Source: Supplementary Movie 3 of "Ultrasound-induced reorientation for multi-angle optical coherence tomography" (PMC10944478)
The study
The authors build a small 3D-printed, fluid-filled octagonal chamber with piezoelectric transducers on its sides. Standing ultrasound waves (about 600 kHz) are used to hold samples without contact, with the aim of imaging them from several viewing angles.

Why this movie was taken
To test the chamber on a sample smaller and less elongated than a zebrafish embryo. The sample is a spheroid of mouse B16-F10 melanoma cells, grown by the hanging drop method and fixed in paraformaldehyde, so it is not alive. It is seen in darkfield with a long-working-distance 5x objective; there is no fluorescent marker, and grey level is scattered light. Bright spots are dust from earlier imaging. The movie joins several recordings with title cards; overlaid text gives the drive voltages of the top and one side transducer (S3) and their relative phase. Scale bar 250 µm. Frame interval and playback speed are not stated.

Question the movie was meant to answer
How do the spheroid's position and orientation behave under different voltage and phase settings of the two transducers?

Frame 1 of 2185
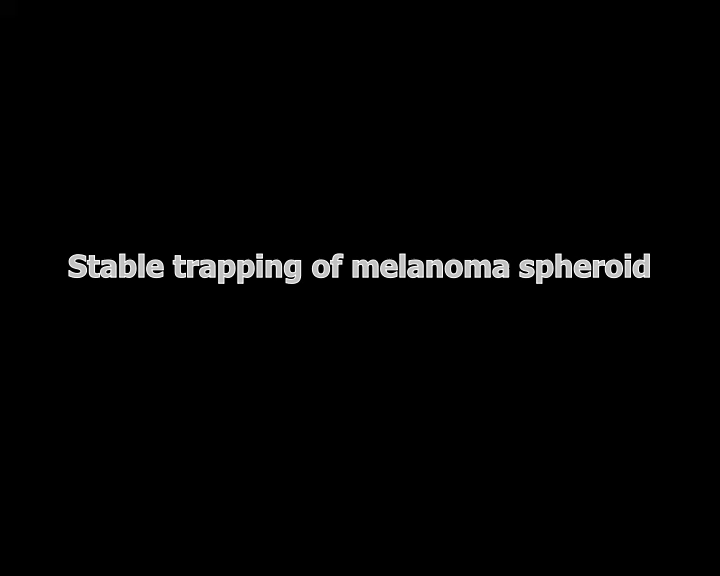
The system is a ball of mouse B16-F10 melanoma cells, a pigment-lineage tumour line. In a hanging drop, such cells settle together at the bottom and, as known from other spheroid work, bind through cadherins and secreted matrix into a compact, tissue-like aggregate. Paraformaldehyde has since crosslinked its proteins, so the cells cannot crawl, divide or contract. Any movement must come from outside forces: ultrasound, gravity or fluid flow.

Cells are generally slightly denser and stiffer than the surrounding water, so a standing wave pushes them toward pressure nodes. At about 600 kHz in water, nodes should lie roughly 1.2 mm apart, probably leaving room for the whole spheroid to sit in a single trap. Holding its orientation is harder: acoustic torque depends largely on a body being elongated, flattened or uneven, and a perfect sphere would offer little for the field to turn or lock. The experiment therefore asks whether this rounder aggregate's remaining asymmetry is enough, as the voltages and phase of the top and S3 transducers change.

No cells are visible yet. The opening card announces "Stable trapping of melanoma spheroid", so the first recording should show the held state, but the spheroid's shape, position and stability remain to be seen.

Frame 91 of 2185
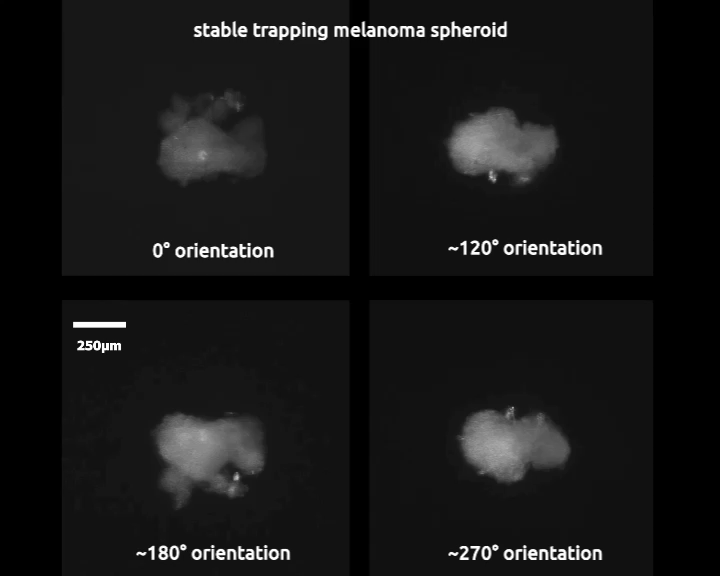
The fixed melanoma aggregate is shown held in four orientations, and it is far from a perfect sphere. It has a large, strongly scattering lobe joined to a smaller, dimmer one, with loose cell clumps along one flank. Perhaps two aggregates fused, or cells compacted unevenly in the drop before fixation; the dimmer lobe could also be partly out of focus or hold more light-absorbing melanin.

At about 0.5 mm long, the aggregate fits within one trap, as estimated earlier. The two lobes keep their order in every view, while the ragged flank and its attached dust swap sides between 0° and about 180°. That fits a rigid body turned about its long axis, rather than cells rearranging. My earlier worry about roundness was too strong: this lobed, lopsided shape probably gives the sound field something to grip. One frame of each pose cannot show how steadily it is held.

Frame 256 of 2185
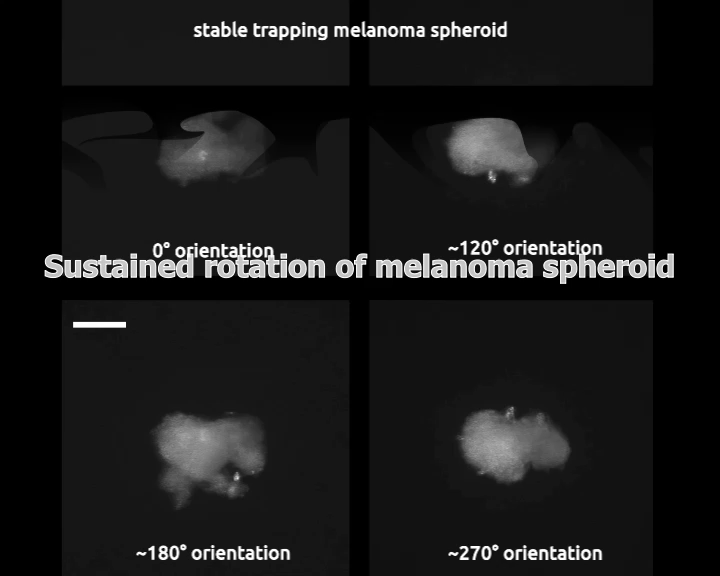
The sound field holds the melanoma aggregate still in all four poses, filling in the steadiness that a single frame of each could not show. Both lobes, the ragged flank and its attached dust keep their places to within about 2 µm while the recordings run, with no visible drift, sinking or turning. The last stretch before the next title card is a frozen image, so it adds nothing to the hold, and the apparent reshaping of the upper aggregates is only that card's transition.

Steady position suggests that radiation force balances the aggregate's small excess weight. Steady angle suggests that acoustic torque on its lopsided shape returns it after small disturbances, and that any streaming flow is too weak to spin it. Because it rests at opposite angles, such as 0° and about 180°, gravity pulling a heavier side down probably does not set the pose; the field does. The loose clumps neither flutter nor shed, as expected of crosslinked cells. With playback speed unknown, how long the hold lasts is unclear.

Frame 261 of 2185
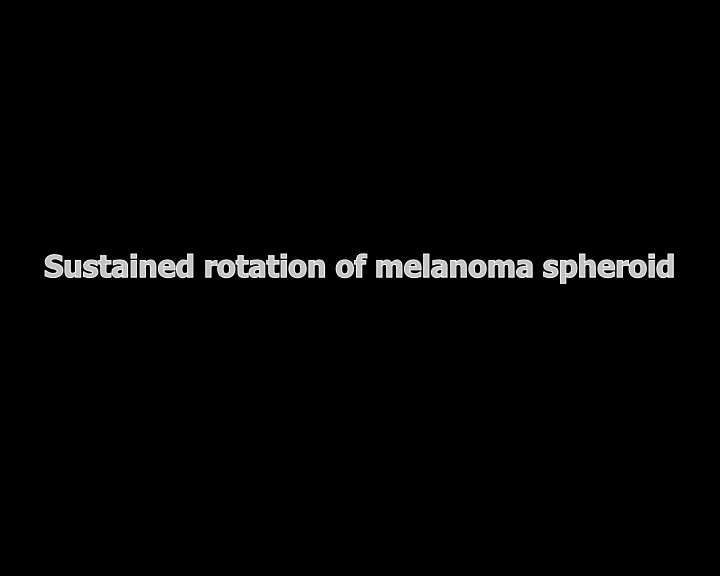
The melanoma aggregate is out of view behind a card announcing "Sustained rotation of melanoma spheroid", so this interval shows no new behaviour and leaves the evidence for steady holding unchanged.

The card does shift the question from locking to spinning. A lopsided body in a fixed field feels a restoring torque that vanishes at preferred angles, which suits holding but not continuous turning. As known from other acoustic work, two crossed waves driven out of phase can also drag fluid around in the thin viscous layer at a particle's surface, producing a steady torque even on a round body. If that drives the rotation here, the relative phase of the top and S3 transducers should matter. The aggregate's uneven lobes would probably make it speed up and slow down within each turn. Because the cells are crosslinked, the lobes, ragged flank and dust should turn together as one body.

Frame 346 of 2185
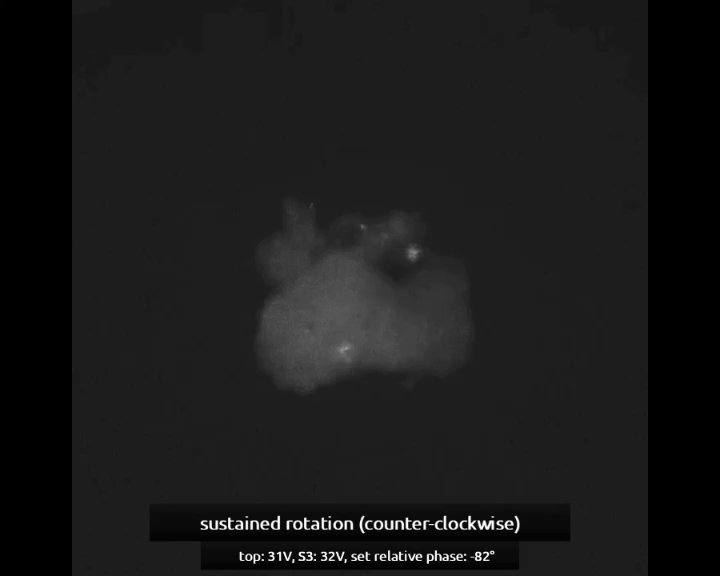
The sound field is now set up to turn the fixed melanoma aggregate continuously. The two drives are nearly equal (31 V and 32 V) and set 82° apart, close to the quarter cycle at which, as known from other acoustic work, crossed waves give the strongest steady viscous torque. This agrees with the mechanism proposed earlier, although the phase inside the chamber may differ from the electrical setting. The caption says counter-clockwise, but one pose after a title card shows neither turning nor its speed.

The aggregate keeps its architecture: a large, well-scattering lobe, a shallow waist and a dimmer lobe. The ragged flank now stands out in profile, with finger-like clumps and open gaps, probably cells that never compacted into the main mass. They remain attached, as expected after crosslinking. Dust on this flank and near the waist can serve as landmarks: in a rigid turn about the long axis, they should cross the body and disappear behind it together.

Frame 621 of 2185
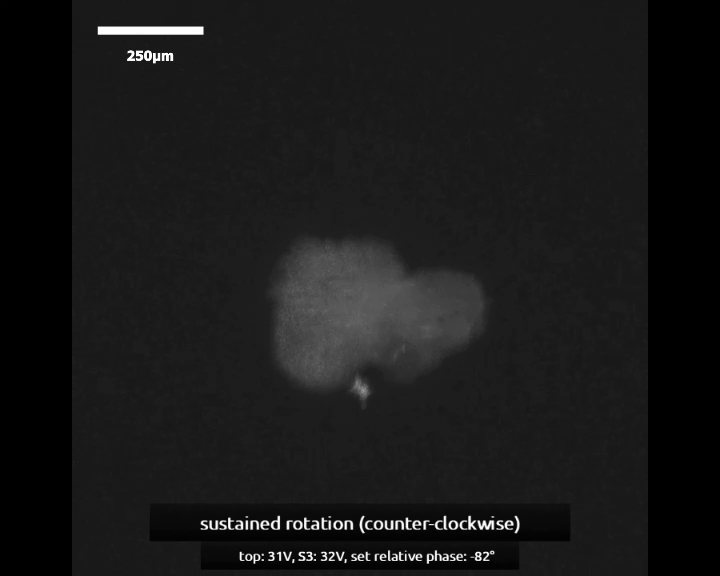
The sound field turns the fixed melanoma aggregate about its long axis, passing at least half a turn and probably reaching about three-quarters. The ragged flank goes behind the body, emerges along the opposite edge, then leaves profile again; the dust at the waist follows from the near face over the edge, out of sight and back at the far edge. This ordered passage argues against simple rocking.

With voltages and phase unchanged, locking torque alone should have stopped the body at a preferred angle. A steady torque, probably viscous, therefore seems to exceed it and be balanced by fluid drag, though swirling streaming could contribute. Poses half a turn apart look like near mirror images but do not recur at equal spacing: the wait is about 160 frames for the opening pose and about 180 for those just after it, as the flank heads behind the body. The turn is therefore somewhat uneven, and a heavier side cannot be excluded.

The lobes keep their order, the changing outline is new sides coming into view, and the centre shifts only slightly, so trapping persists during rotation.

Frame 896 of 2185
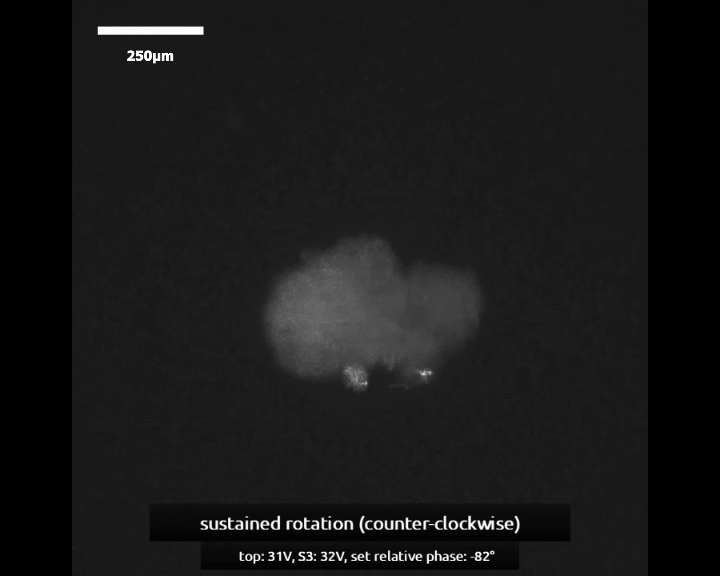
The sound field keeps the fixed melanoma aggregate turning the same way. With the previous stretch it has now passed more than one full revolution, so this is sustained rotation and not a swing between two locked poses. The opening pose returns after about 312 frames; at 25 frames a second that would be 12.5 s, the period the authors report. The waist dust crosses the near face, goes over one edge and behind, and a bright clump, probably the same dust, reappears at the opposite edge. The ragged flank leads it, passing behind and emerging on that far side.

The turning is not even. The flank leaves profile quickly at the first edge but lingers at the opposite one, and the half turn in which it goes behind takes about 180 of the 312 frames. A locking torque should repeat every half turn, so this once-per-turn difference suggests that a heavier side or an off-centre seat in the trap also contributes, unless the axis is tilted toward the viewer.

Lobe order and centre barely change, and the loose clumps stay attached, so the crosslinked tissue withstands the flow while radiation force still traps it.

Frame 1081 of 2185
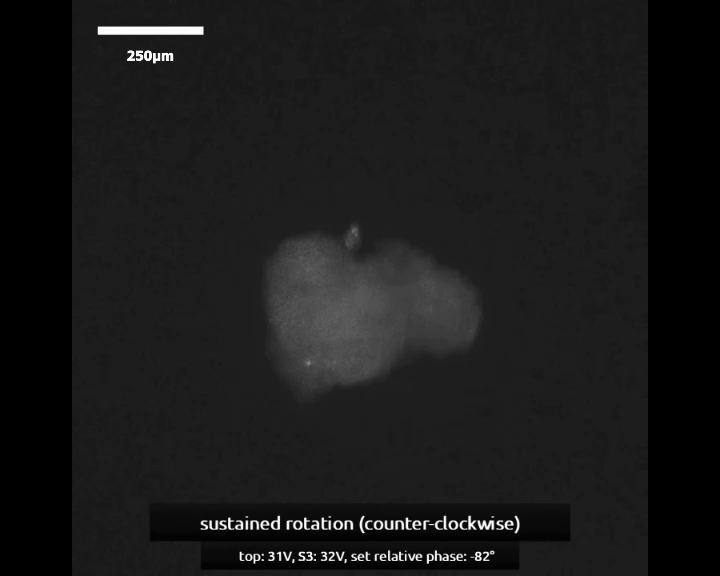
The sound field carries the fixed melanoma aggregate through roughly another half turn, in the same direction and at unchanged drive. The ragged flank, ahead of the waist dust as before, crosses the near face, stands out in profile at the upper edge and then passes behind; the dust follows to that edge, while the opposite edge brings a second small speck onto the near face.

Its pace again looks uneven. The dust barely leaves the lower edge at first, sweeps past the middle of the face while the flank swings into profile, then slows toward the upper edge. Projection alone makes landmarks linger at edges, but the mid-face jump seems larger than that explains, so an angle-dependent torque probably still modulates the steady one.

The dimmer lobe stays dim from every side. That favours a real difference, perhaps more melanin or different packing, although a lasting focus or lighting offset remains possible. The loose clumps stay attached and the trap holds.

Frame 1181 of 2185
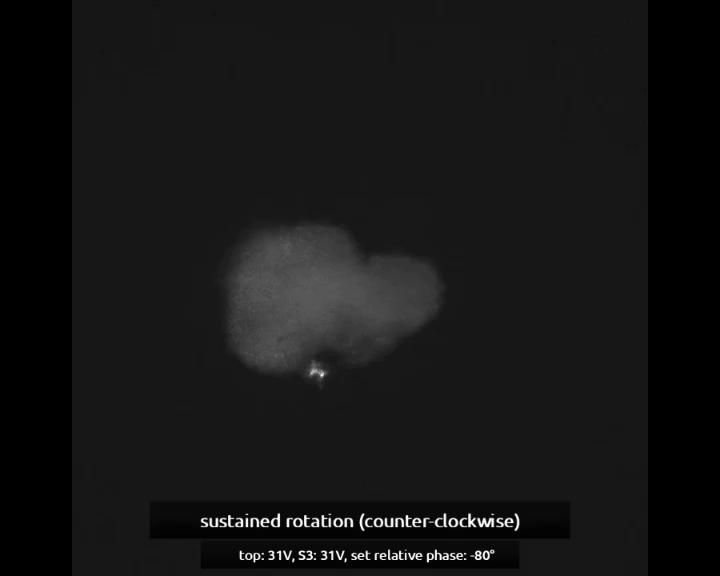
The sound field has been reset for a new test: can the torque on the fixed melanoma aggregate be reversed? The card announces a direction change, but the caption still says counter-clockwise, at 31 V on both drives and −80°, almost the earlier −82°. This is therefore probably the starting state. If crossed-wave viscous torque drives the turning, flipping the sign of the phase should reverse it while the trap holds. A purely shape-locking torque would only shift the preferred angle.

The aggregate keeps its two lobes, waist and roughly 0.5 mm length. The dust clump at the waist now sits on the lower edge, roughly half a turn from its last pose, and the ragged flank is out of profile. Because the recordings are separate, neither this angle nor the sideways offset shows motion.

Before the cut the last image of the aggregate was simply held on screen, so its stillness there does not report a stop; it was turning until the recording ended.

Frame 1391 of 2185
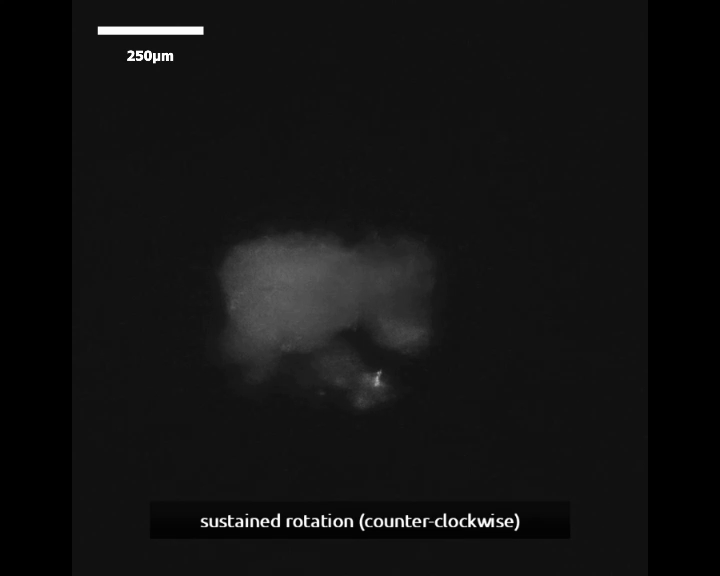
The sound field spins the fixed melanoma aggregate through about three-quarters of a turn in the same direction as before, so this is the starting state for the reversal test. The ragged flank still leads the waist dust: it stands in profile along the upper edge, passes behind as the dust reaches that edge, then emerges along the lower edge. Similar turning at −80° and −82° suggests a repeatable torque, but does not yet test its dependence on phase sign.

The pace is again uneven. The first pose returns as a near mirror image after about 130 frames, but poses in which the flank stands along the upper edge take about 160 or more. A locking torque that repeats every half turn would make these waits equal, so a heavier side or an off-centre seat in the trap probably adds to it, as in the first recording.

The centre stays put and the loose clumps remain attached. The phase caption has just disappeared, perhaps ahead of the switch, but no reversal is visible yet.

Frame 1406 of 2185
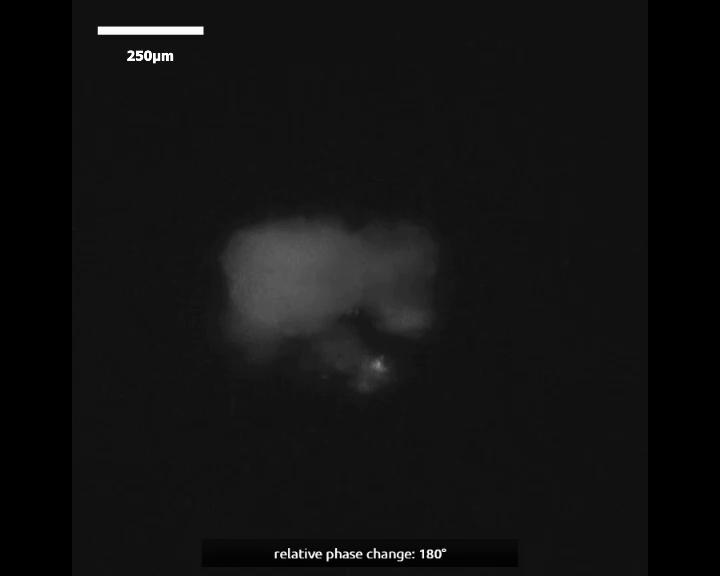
The sound field has just had its relative phase shifted by 180°, and the first visible response of the fixed melanoma aggregate is a sideways jump, not yet a reversal. The aggregate hardly moves at first, then both lobes, the ragged flank and its dust shift together by about 40 µm toward the upper side. Their spacing is almost unchanged, so the body is carried rigidly, with little turning.

The likely cause is that the two crossed waves now interfere with opposite sign, slightly moving the force balance that sets the trap centre. The step is tiny beside the estimated 1.2 mm node spacing, so the body probably remains in the same trap. Its surface detail and dust also soften, suggesting a small move in depth, though motion blur could contribute. A brief loss of drive during switching is another possibility.

Flipping the phase should take −80° to about +100°, reversing the viscous torque. That prediction is still untested: the landmarks must now retrace their path.

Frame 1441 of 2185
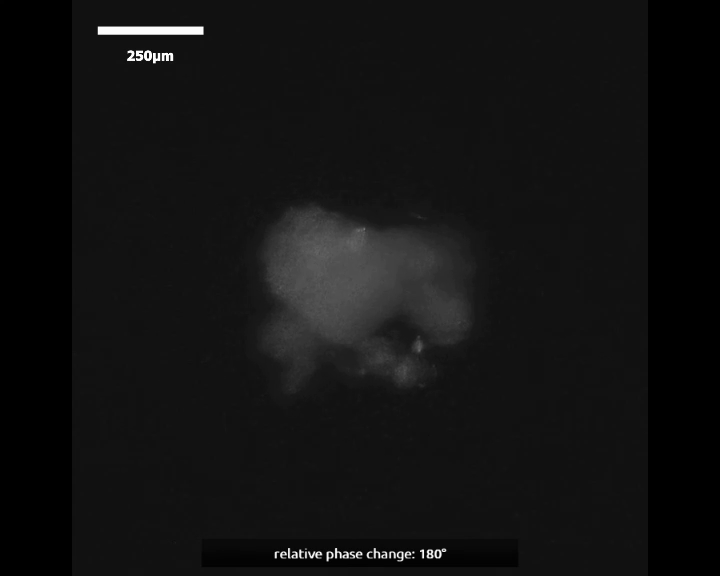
The sound field's 180° phase change has moved the fixed melanoma aggregate to a new resting place and has begun to turn it backward. Both lobes and the ragged flank glide together along the body's long axis by about 80–90 µm, fast at first and then slowing. That looks like viscous relaxation toward a shifted force minimum, so the response was not just the single jump I described; it still fits within the estimated node spacing.

The turning shows because the aggregate retraces the poses it passed just before the switch, in the opposite order. The bright dust on the flank moves inward toward the body and dims, the loose clumps spread back into the clear profile they had earlier, and a bright patch brightens at the upper waist. That patch is probably the waist dust, last tracked going behind over the upper edge and now coming back the way it went. The retrace covers only about a tenth of a turn so far, but it is what a reversed viscous torque predicts, and gliding alone would not produce it.

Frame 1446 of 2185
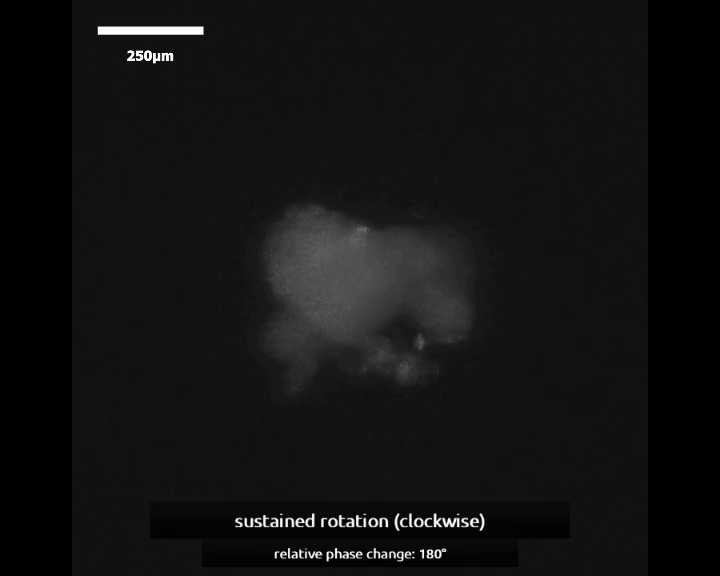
The sound field is still slowly turning the fixed melanoma aggregate backward about its long axis, while its glide along that axis has slowed to about 2 µm every four frames. The loose clumps and dust on the ragged flank move inward by roughly 5–10 µm, but the opposite edge hardly moves, which points to rotation more than sideways drift. The aggregate is therefore probably nearing its shifted force minimum, with torque now producing most of the motion.

The caption now calls the rotation clockwise, the reversal predicted from flipping the phase, and the landmarks agree. The bright patch at the upper waist grows clearer without moving measurably, as expected if the waist dust is returning over the edge it last crossed. The flank's inward motion continues the backward run through earlier poses: in the counter-clockwise turn the same clumps moved outward here, as they emerged from behind the body. The interval is too short to show how far the reversed turn will go.

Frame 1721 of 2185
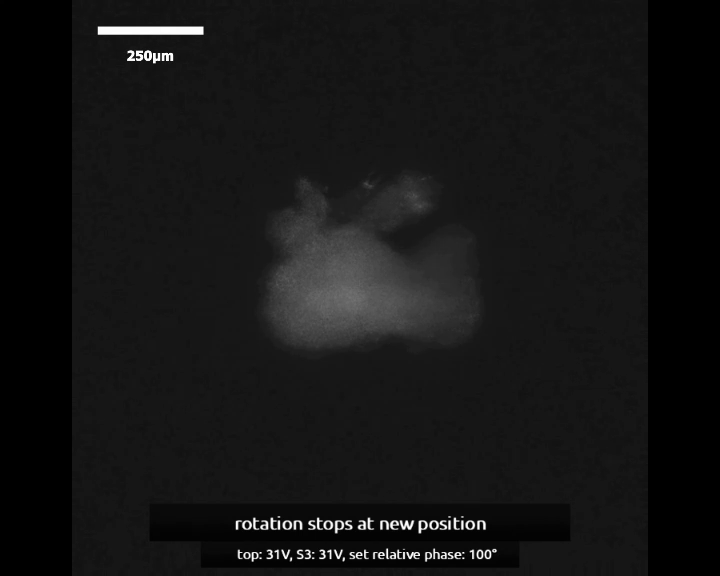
The reversed torque carries the fixed melanoma aggregate backward through about half a turn, and then the locking torque appears to win and the turning stops. The ragged flank goes from the lower edge to the upper one behind the body, slowly at first and then fast. Its specks show dimly over the smaller lobe on the way, as they did when it passed behind in the opposite direction. The waist dust stands on the upper edge, then moves down onto the near face as far as its middle, blurring as it goes. These poses are those of the counter-clockwise turn in reverse order, so the captioned clockwise reversal is real.

The lobes and clumps then hold almost the same pose, with only slight settling and a drift of roughly 30 µm back along the long axis toward the larger lobe.

At 31 V on both drives and 100°, the steady torque changes sign but can no longer carry the body past a preferred angle, so the phase flip did not simply mirror the earlier spin. Probably the shifted trap sits where the two waves differ in strength or local phase, weakening the viscous torque.

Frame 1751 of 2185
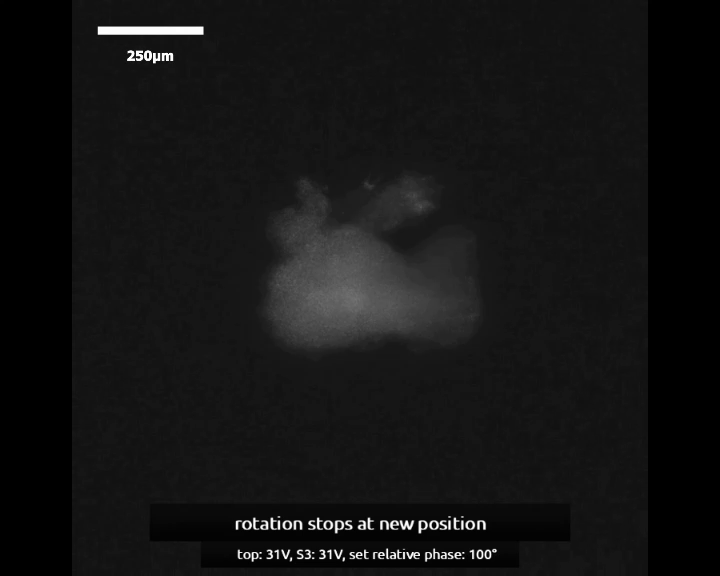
The sound field keeps the fixed melanoma aggregate locked at its new pose. Both lobes, the cleft between them and the ragged flank stay in place to within a few micrometres, with no sign of the turn resuming. A slight change in brightness among the flank specks is too small to count as rotation. The earlier drift along the long axis has essentially ended, so the body now seems settled in both position and angle.

This strengthens the view that the stop is a true balance and not just a slow part of an uneven turn: at 31 V on both drives and 100°, the locking torque on the lopsided body probably cancels whatever steady torque remains. A steady torque that has nearly vanished at this site would look similar, and only a nudge or a new drive setting could separate the two.

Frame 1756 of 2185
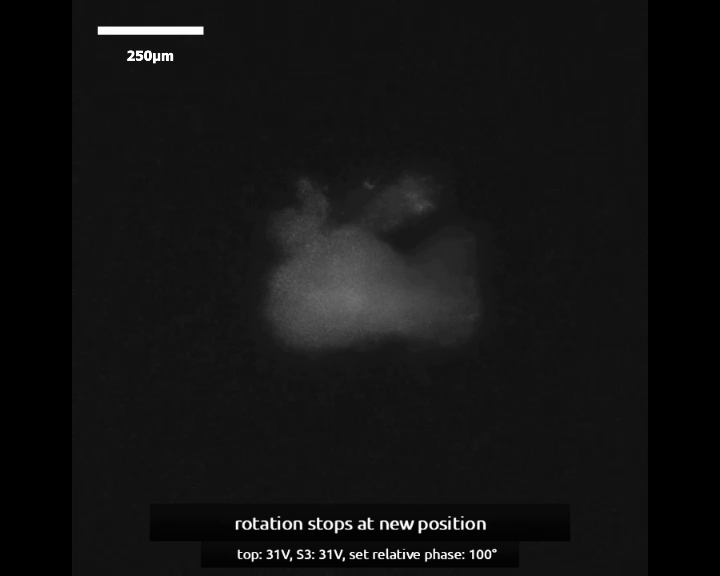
The sound field leaves the fixed melanoma aggregate where it was: both lobes, the cleft, the loose clumps and the flank specks keep their places, with no measurable turning or drift. The slight, even loss of grain and brightness extends into the empty fluid, so it does not report a change in the tissue or its depth.

The pose still fits a balance in which locking torque on the lopsided body offsets any remaining steady torque at 31 V on both drives and 100°. So short an interval adds little by itself. The image grain keeps changing from frame to frame, unlike the frozen image before the earlier cut, so this is a recorded hold and not a still, and it extends the rest that began with the slow settling after the half turn.

